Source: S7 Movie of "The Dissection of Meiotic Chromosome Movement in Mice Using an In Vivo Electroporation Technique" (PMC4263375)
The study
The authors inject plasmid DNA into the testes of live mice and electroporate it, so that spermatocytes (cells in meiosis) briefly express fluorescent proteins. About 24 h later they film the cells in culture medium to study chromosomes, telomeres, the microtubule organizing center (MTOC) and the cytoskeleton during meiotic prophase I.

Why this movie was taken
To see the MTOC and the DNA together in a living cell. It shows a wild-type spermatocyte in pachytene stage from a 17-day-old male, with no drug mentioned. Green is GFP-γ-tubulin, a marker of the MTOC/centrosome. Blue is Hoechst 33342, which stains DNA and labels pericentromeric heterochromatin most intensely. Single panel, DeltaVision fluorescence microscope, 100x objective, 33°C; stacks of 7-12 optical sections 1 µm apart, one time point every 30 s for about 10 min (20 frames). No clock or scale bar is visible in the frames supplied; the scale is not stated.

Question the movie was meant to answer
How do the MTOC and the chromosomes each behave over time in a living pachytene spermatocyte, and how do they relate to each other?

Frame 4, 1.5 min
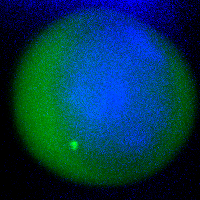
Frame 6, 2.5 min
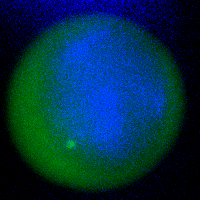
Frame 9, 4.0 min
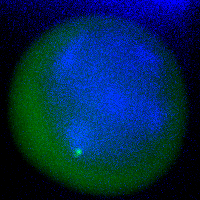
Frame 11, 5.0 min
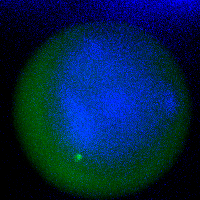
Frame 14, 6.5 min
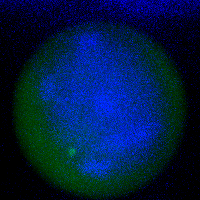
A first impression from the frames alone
One heterochromatin cluster may make a one-way orbit of more than half a turn in about 5 min. If nearest-position identities hold, one dense Hoechst region can be followed from the flank opposite the thick cytoplasm at 2.0 min, past the far margin near 4.5-5.0 min, to the thick-cytoplasm margin by 7.0 min. That is very roughly 200 degrees in a single sense, in steps and pauses. Published pachytene nuclei are described as wiggling, so sustained one-way turning followed by a late reversal would be a different, more persistent regime. Persistence suggests a lasting bias in motor pulls or track layout. The identity chain is weakest between 3.5 and 4.5 min and between 5.5 and 6.0 min, where a cluster moves a large fraction of the spacing between clusters.

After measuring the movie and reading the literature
Whole nucleus turns one way, as paper reported
In one living mouse sperm precursor cell the DNA clumps at the nuclear edge turn mostly one way for about 7.5 minutes while the centrosome stays put, which is the nuclear rotation the paper itself reports and traces for this very cell.

During meiotic prophase, telomeres are coupled through the nuclear envelope to the cytoskeleton, and the pull can turn the whole nucleus. The first reader proposed that one heterochromatin cluster in this spermatocyte makes a one-way orbit of more than half a turn in about five minutes.

First, what does not hold firmly. The angle depends on which blob is which. Linked by nearest position, the reader's cluster gains 225 degrees over frames 5 to 15, with ten of ten steps in one sense. Without identities the same frames give 126 degrees, 99 to 138 across settings. The link from frame 9 to 10 is unresolved. One of four clusters runs backwards over frames 6 to 12.

The sense of turning is better supported. Three of four peripheral clusters sweep counter-clockwise, so this is turning of the nucleus and not one cluster's orbit. All 15 steps of frames 2 to 17 are counter-clockwise (p=0.0004), but I chose that window after looking. Over the whole movie it is 15 of 19 (p=0.015; 0.015 to 0.12 across settings), and net angle alone is not significant. The last three steps turn back.

The MTOC stays within 226 to 246 degrees about the nucleus, although the bright side of the cytoplasm shifts and returns. Of three untreated cells in other movies, S4 turns the same way, S1 the opposite way in Hoechst, and S9 is weak; the single nocodazole cell, S10, has no net turn. Thinning S4 from 7 to 28 seconds kept the right sense in four of four Hoechst subsets but misjudged the size by up to about 40%. That is just the weakness suspected here.

The source paper reports the event. Figure 5C is this movie, with one cluster starred and its path drawn from the right, over the top and left, to the bottom. The text calls it unidirectional rotation with a fairly stable MTOC, and reports rotation of the entire nucleus in more than ten cells per stage. The authors starred a different cluster, so their trace supports the same rotation separately.

Cause is untested in this movie: microtubule dependence comes from the paper's drug data, and motor bias is inference. The 'wiggling' contrast fits a 2018 tissue study of six spermatocytes. Persistence, handedness and late reversal remain unplotted in what I read, but one cell at 30 seconds cannot settle them. The phenomenon is real and already reported; novelty is low.

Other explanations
1. Different clusters entering and leaving focus in turn as the sole cause: about 9%. For: unresolved 9-10 link, interior band in frames 12-14, backward cluster D. Against: three parallel bands, and continuous drift at 7 s in S4. It may well explain part of the 225 against 126 deg gap.
2. Whole-cell or stage rotation: about 2%. For: the cytoplasmic bright side shifts about 70 deg and returns. Against: the MTOC does not follow, and the shift goes back while the nucleus does not unwind as far.
3. Clockwise turning aliased by 30 s sampling: about 2%. Against: clockwise fits 0.28, CCW 0.49.
4. A new, more persistent regime set apart from 'wiggling': about 5% (can coexist with the best explanation). Against: the source paper already reports one-way rotation in more than 10 cells per stage.

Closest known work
PMC4263375 (source; opened): same cell, same movie, same conclusion. Left over: a second cluster traced, and angles in degrees.
PMC6096571 (passages opened): cumulative rotation plotted for 5 zygotene oocytes and 6 pachytene spermatocytes in cultured tissue; oocytes rotated long in one direction, spermatocytes 'wiggled'. Same kind of measurement; differs in tissue context and 1.5-2 s single-plane imaging. Probably the 'wiggling' the reader meant.
Earlier reports of rotating rodent spermatocyte nuclei are cited by the source paper (originals not opened).

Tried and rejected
Direct frame 5 to 15 correlation: uninformative, +12 deg (0.50) and -141 deg (0.46). Net-sum shuffle: not significant on the chosen window (p=0.09) or on all frames (p=0.28-0.43). Pooled correlation across frames 9-10: failed to settle the link. GFP-channel rotation at 30 s: disagrees with Hoechst in S1, S9 and S11. An identity-proof 3D test cannot be run, as only projections are supplied. S2, S3, S5, S6, S8 and S12 were not opened (limit of 5 movies).

